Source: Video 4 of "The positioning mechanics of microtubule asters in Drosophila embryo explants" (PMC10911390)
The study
The authors deposit small drops of cytosol from Drosophila embryos under oil and film microtubule asters (radial microtubule arrays around a centrosome), using drugs, laser cuts and modelling to study the forces that position them. Embryos are gnu mutants, in which centrosomes keep duplicating without nuclear division, so asters can be studied without nuclei.

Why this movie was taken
It is one of the UV laser experiments on explants with two asters. Pulses along an ellipse around both asters (about 21.7 by 10.8 µm, three times at 15 s intervals) are meant to destroy microtubules in the periphery. The asters were about 7 µm apart at ablation. A yellow line marks the ablation from 00:15 to 00:45. Magenta is RFP::β-Tubulin (microtubules); green is Spd2::GFP (centrosomes). The larger round spheres are probably autofluorescent yolk, as described for a similar movie. Single panel; maximum-intensity Z-projection; 4 frames/min; clock in min:s, from -02:00 to 04:45. Scale bar 10 µm.

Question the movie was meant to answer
How, if at all, do the positions of the two asters and the distance between them change after microtubules around them are cut?

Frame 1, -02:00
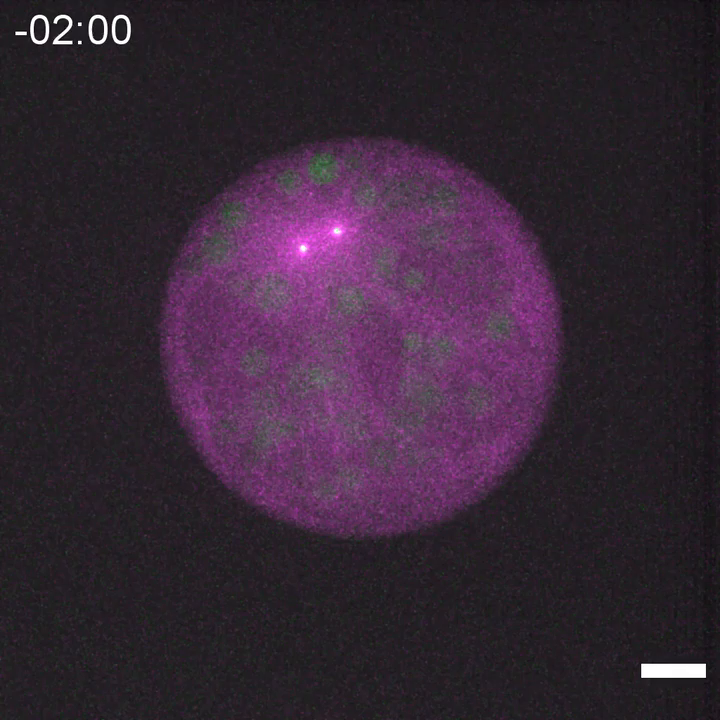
Two microtubule asters share a drop of embryo cytosol about 60 µm across, with no nucleus, spindle or cell cortex to hold them. Each is organised by a centrosome, where Spd2 helps build the pericentriolar material that nucleates microtubules. Tubulin and Spd2 coincide in two compact foci about 6 µm apart. The tubulin haze is brightest around and between them, consistent with overlapping arrays. A few faint tubulin streaks run from the pair into the drop's interior and may be long microtubules or bundles, but single microtubules are not resolved. The diffuse tubulin filling the drop is probably mostly unpolymerised dimer, and the larger dim spheres are probably yolk.

In a gnu mutant, centrosomes duplicate without nuclear division, so these may be recently separated sisters. In other systems, asters are moved by microtubules pushing on boundaries, by dynein pulling through the cytoplasm or at the cortex, and by motors or crosslinkers acting where arrays overlap. The pair lies well off-centre, with both centrosomes about 13 µm from the drop's edge, so peripheral forces could be unequal on its edge-facing and interior-facing sides.

The laser will cut microtubules around the pair while largely sparing those between them. If outward pulling holds the asters apart, they should approach; if repulsion between them dominates, they should stay apart or separate further. For now the pair is intact, and one frame cannot show whether it is already moving.

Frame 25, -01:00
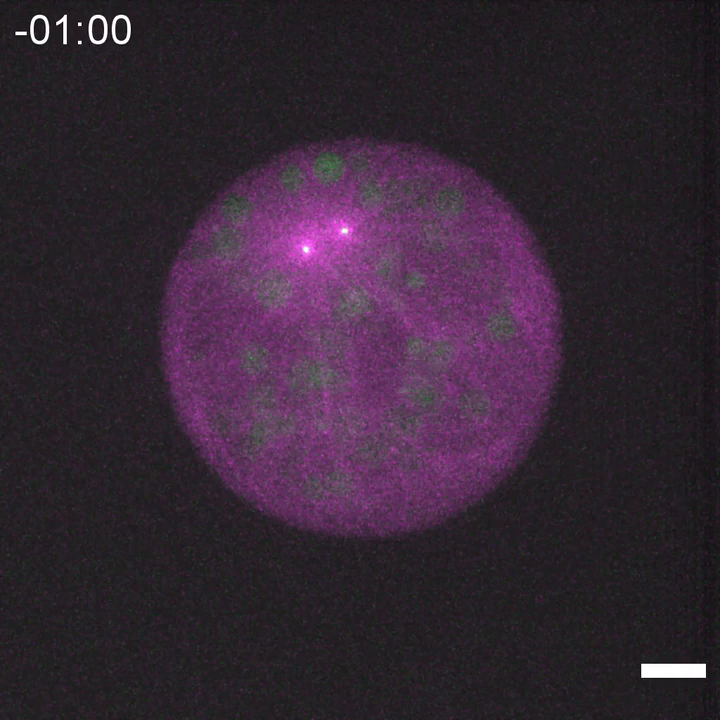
The two asters are already moving apart before any cut. The distance between their Spd2-marked centrosomes grows from about 6 to nearly 7 µm, close to 0.8 µm/min, in small steps rather than one jump. Any response to the laser must therefore be judged against a pair in motion, not against a resting one.

One centrosome, which I will call the leader, accounts for most of the movement: it shifts about 1.2 µm along the drop's edge while its partner shifts about 0.5 µm the same way. The two lie almost equally far from the edge, about 13–14 µm, so distance to the boundary does not obviously explain which one leads. Part of the pair's displacement is probably passive: yolk spheres around the drop also shift slightly, in a pattern resembling a slow turn of the cytosol. A common turn cannot lengthen the gap, however, so something is pushing or pulling the asters apart. Repulsion through overlapping microtubules and outward pulling on peripheral ones both fit.

Each centrosome keeps its tubulin halo, and the faint tubulin streaks from the pair toward the drop's interior persist. If these are long microtubules or bundles, the ellipse would cut them.

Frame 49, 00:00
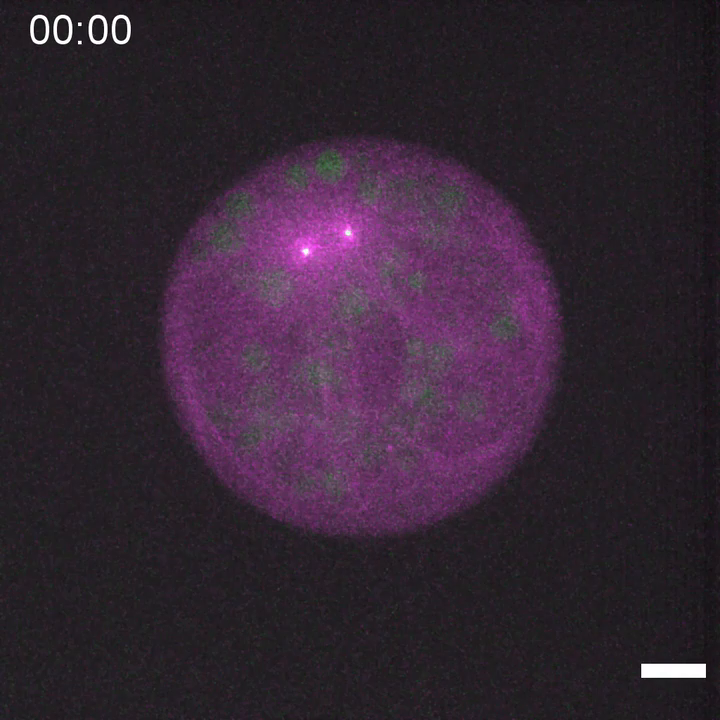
The two asters keep separating right up to the cut, but more slowly. The distance between their centrosomes rises from about 6.7 to 7.2 µm, roughly 0.5 µm/min against 0.8 before, with most of the gain in the second half of the minute. This may mean that whatever drives them apart weakens as they separate, as expected if microtubule overlap shrinks, but the difference is close to measurement error.

Again the leader makes the lengthening, moving along the drop's edge while its partner gains nothing in that direction. Both also drift about 0.3 µm toward the drop's interior, keeping nearly equal distances from the edge, while yolk spheres nearby hold or move slightly the other way, so bulk flow does not readily explain the drift. Pushing from the near edge or pulling through the cytoplasm could.

Both tubulin halos persist, so the laser will meet intact arrays. Some faint tubulin streaks in the interior come and go, and one lies far from the pair, so not all need belong to these asters.

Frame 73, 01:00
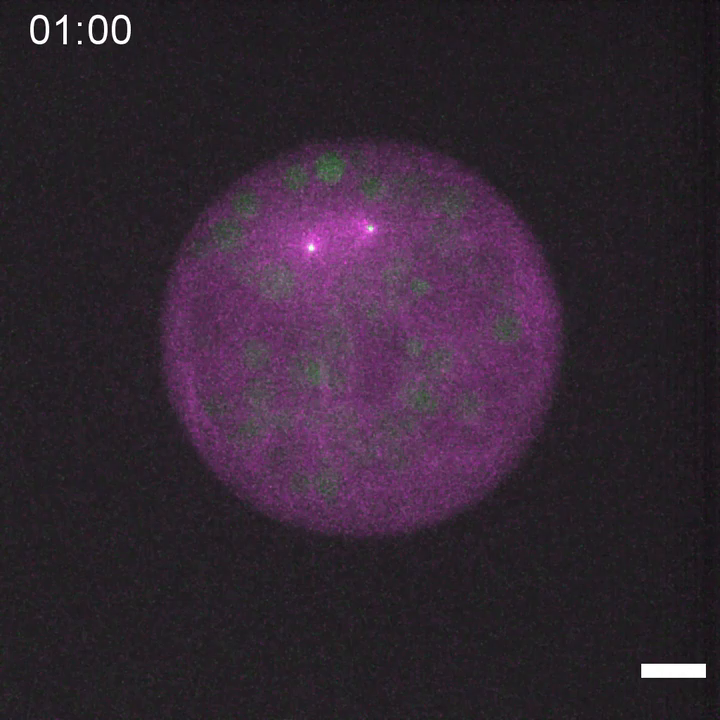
The pair separates faster while its surrounding microtubules are cut, rather than falling together. The distance between Spd2-marked centrosomes grows from 7.2 to about 9.7 µm, roughly 2.5 µm/min against 0.5 before, with a small gain at the first cut and the largest in the last step.

Outward pulling by peripheral microtubules is therefore unlikely to be the main drive. Repulsion through microtubules between the asters fits better, since tubulin haze persists there. The faster rate need not be caused by the cut. In a larger uncut explant from the same study, asters also accelerate at this spacing and cross the same range at about 3 µm/min; an azide-treated pair does so at about 2.5.

The response is lopsided. The leader moves about 3.5 µm along the drop's edge, and its partner follows by about 1 µm. Nearby yolk shifts almost as far as the partner, so cytosolic flow may carry it. Cutting was uneven: the ellipse passes about 2–3 µm from the leader but 4.5–5 µm from its partner.

Tubulin haze inside the ellipse dims stepwise over the three pulses, by about a quarter. The leader's outward halo loses about half, its partner's about a quarter, and the long interior streak fades. Microtubule loss predicts this, though UV bleaching may contribute. Both centrosomes survive.

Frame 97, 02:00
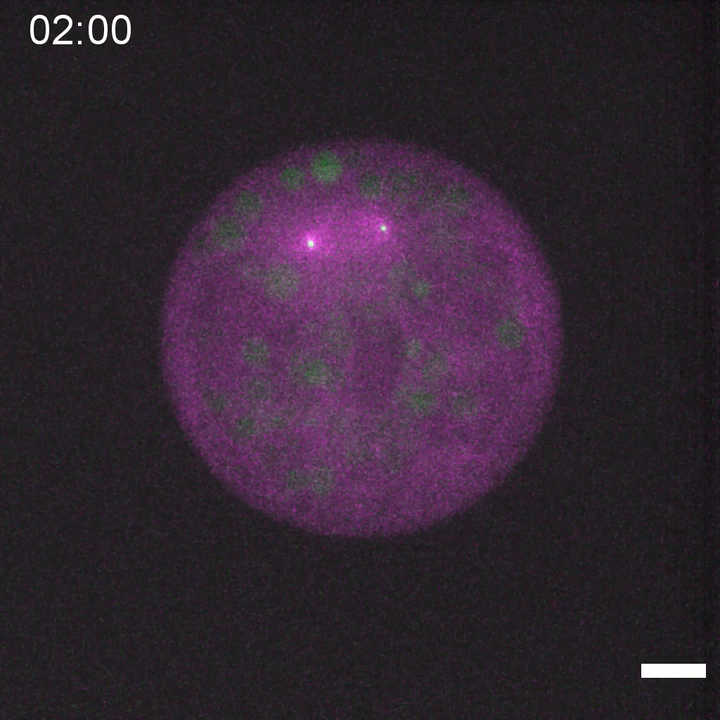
The asters keep moving apart after the cuts end, but the separation now slows and nearly stops. The distance between Spd2-marked centrosomes grows from about 9.7 to 11.6 µm. The first 15 s step runs at about 2.7 µm/min, later steps shrink, and the last adds little more than measurement error. In a larger uncut explant from the same study, asters at these spacings do not slow but move apart at nearly 4 µm/min, so the slowing could be an effect of the lost periphery.

The leading centrosome does almost all of this, moving about 2 µm farther from its partner along the drop's edge. Its partner no longer follows; it shifts about 0.6 µm toward the boundary, while the yolk beside it moves slightly toward the leader. Flow therefore does not explain the partner's movement well.

Slowing fits repulsion that weakens as microtubule overlap thins, although tubulin haze still bridges the gap. Regrown outer microtubules could also be resisting again, but the haze where the laser cut has not recovered, so extensive regrowth is not evident. The tubulin halo is stronger around the trailing centrosome, perhaps because its array was cut less closely. A denser array could also make it harder to move, but individual microtubules cannot be seen.

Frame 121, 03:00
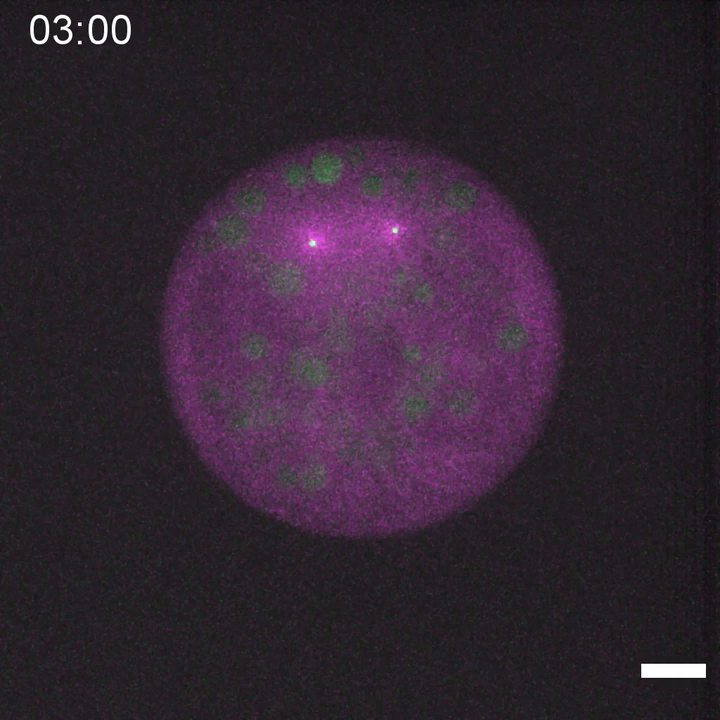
The asters have not settled: separation resumes after a brief pause. The distance between their Spd2-marked centrosomes rises from about 11.6 to 13.0 µm, about 1.4 µm/min. That is slower than just after the cuts but still two to three times the pre-cut rate. The first step is small and later ones larger, so the near-stop I noted at 02:00 was a pause rather than an approach to a final spacing.

The leader again accounts for most of the gain, moving nearly 2 µm, while its partner shifts about 0.3 µm the same way. Yolk around the drop shifts in a slow-turn pattern, with spheres near the pair moving roughly 0.2–0.9 µm, so some of this motion is probably passive. Relative to the cytosol, the trailing aster may be holding still or backing away, making the separation less one-sided than it looks.

Tubulin haze still spans the gap, brighter than on the outer sides at similar distances, consistent with residual overlap that could sustain repulsion. Outward pulling by regrown microtubules is not excluded this late, though the halos have barely strengthened.

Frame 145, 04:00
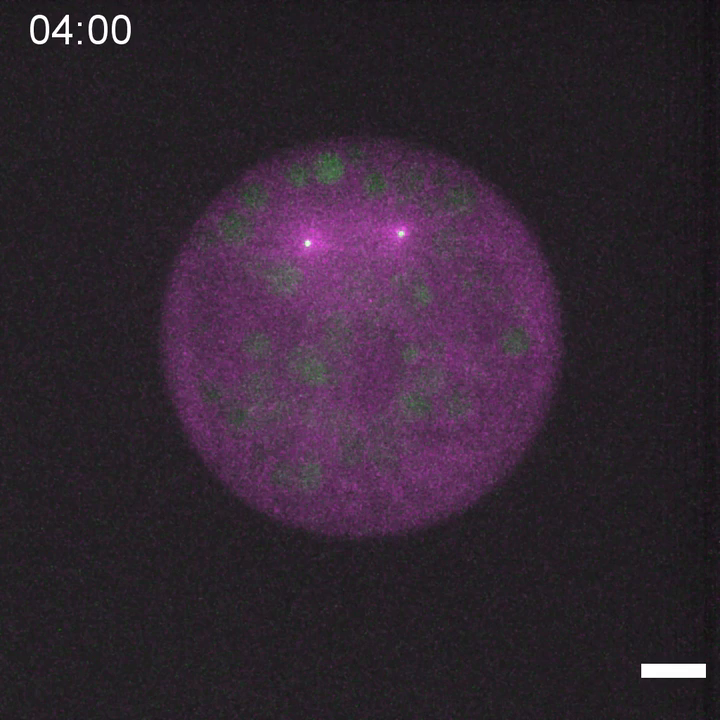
The two asters now move apart from both sides, instead of one doing nearly all the moving. Their centrosome spacing grows from about 13.0 to 14.7 µm, twice the distance at the cut, at about 1.7 µm/min. The first 15 s adds little, and later steps add roughly 0.5 µm each.

The leader moves about 1.1 µm, while its partner backs away by 0.8 µm, mostly in the last 30 s. Yolk on the near-edge side drifts toward the leader, in the same slow-turn pattern as before, and the large sphere on the partner's interior side shifts only about 0.3 µm in the partner's direction. Flow therefore explains little of the backing away, which supports active movement of the trailing aster, something I could only suspect at 03:00.

Both asters remain 12.5–13 µm from the edge, so a change in boundary distance does not explain the shift to two-sided movement. The separation has not faded as simple loss of overlap predicts. Regrowth may be renewing overlap, since tubulin haze still spans the gap, or pulling may be contributing, but the halos have not visibly recovered.

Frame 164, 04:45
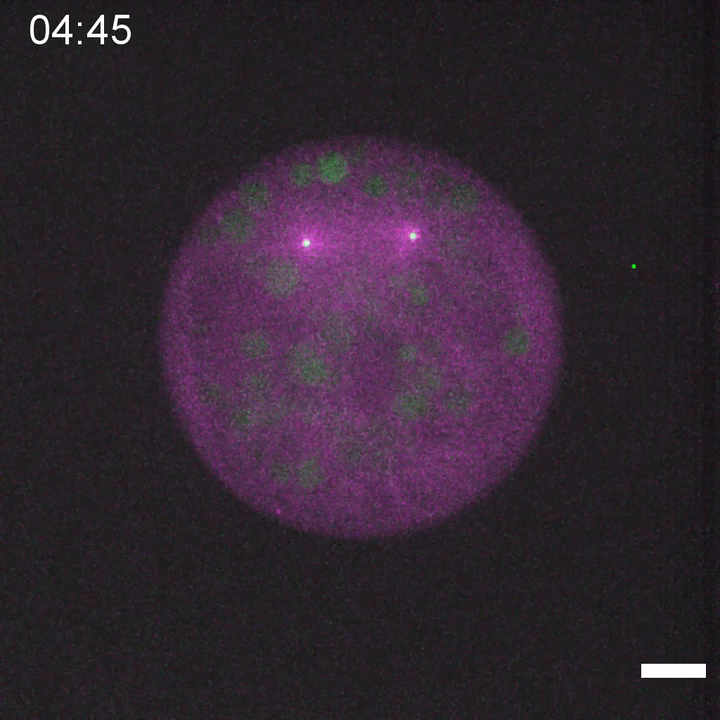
The separation speeds up again rather than settling. The spacing between the Spd2-marked centrosomes grows from about 14.7 to 16.7 µm, roughly 2.7 µm/min and close to the rate during the cuts, with the largest step in the last 15 s.

The two-sided movement at 04:00 was brief. The leader now travels about 1.9 µm, while its partner backs away only about 0.2 µm. Near-edge yolk drifts about 0.5 µm the leader's way and some interior yolk drifts the opposite way, so flow cannot account for most of the leader's movement.

Acceleration at this distance argues against repulsion that simply fades with shrinking overlap. Tubulin haze still spans the gap and both halos persist, though weaker than before the cuts, so overlapping arrays may still push, but pulling on the leader is equally possible in these frames. Late acceleration needs no cut: in larger uncut explants of the same study, asters cross this range at about 4 µm/min or faster.

Peripheral cutting was thus followed by sustained separation, not collapse. The late movement cannot be credited to the cut; if anything, this pair is slower than uncut ones at the same spacing, although the drops differ in size.

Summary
Two microtubule asters, organised by Spd2-marked centrosomes, move apart in a drop of cytosol without nuclei or cell cortex. They were already separating before the cut, from about 5.9 to 7.2 µm between -02:00 and 00:00 (about 0.6 µm/min). During cutting, the rate rose to about 2.5 µm/min, reaching 9.7 µm at 01:00. Separation nearly paused at about 11.6 µm around 02:00, resumed, and accelerated to 16.7 µm by 04:45. From the cut onward, the leader moved about 10 µm while its partner shifted only about 1.3 µm net. Both stayed about 12–14 µm from the nearest boundary throughout.

Repulsion across the tubulin-rich gap is the simplest drive. In related Drosophila and frog systems, kinesins and crosslinkers acting on antiparallel microtubules are thought to space asters, whereas in C. elegans dynein pulling does (PMC10627822), so the molecular cause stays open here. Comparison movies from the same study favour microtubule-based pushing: colchicine eventually lets a pair draw together, an azide-treated pair still separates, and a single aster cut very close on one side moves toward that side.

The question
After microtubules around the pair were cut, the asters moved apart and did not come together. Their spacing grew from 7.2 µm at 00:00 to 9.7 at 01:00, 11.6 at 02:00 and 16.7 at 04:45. Continuing at the pre-cut rate would give only about 10 µm. Positions changed unequally: the leader moved along the drop's edge and its partner stayed nearly in place.

Peripheral microtubules are therefore not needed in full to keep the asters separating, which argues against outward pulling as the main drive. Whether the cut sped them up is unclear. An uncut pair in a larger explant also accelerates at 6–10 µm, crosses 7.2–9.7 µm at about 3.3 µm/min, and then moves at about 4–6 µm/min to 20 µm, also with one aster doing most of the moving. The cut pair is no faster than this, and slower beyond about 10 µm, so the cut may even have hindered it. Drop sizes differ, only a few explants can be compared, and distances are projected, so movement in depth is missed.

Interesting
1. The pair's axis turned by roughly 23° yet stayed within about 8° of parallel to the nearest boundary (-02:00 to 04:45). Both asters may be held at a preferred distance from the edge. The geometry is clear, but the mechanism is uncertain, because yolk turned the same way by about 9°. Tracking flow and varying drop size would test this.

2. The leader, closest to the cut (about 2–3 µm from the ellipse, against 4.5–5 µm for its partner), lost more tubulin halo and moved most. Its halo was about 90% as bright as its partner's before the cut, 70% at 02:00 and 80% at 04:45, so any regrowth was modest. Closer cutting may have removed more resistance ahead of it, but the leader already led before the cut. I am moderately sure of the intensities and unsure of the link; bleaching or focus could contribute. Filming growing plus ends with EB1, with a bleach-only control, would help.

3. Separation nearly stopped around 01:45–02:15, then resumed, where an uncut pair showed no such slowing. The asters may have lost force until microtubules regrew, or the pause may be chance stepping, since another step at 03:15 was as small. Confidence is low from one pair. Repeats with size-matched uncut controls, dynein inhibition or a second cut between the asters would distinguish these.

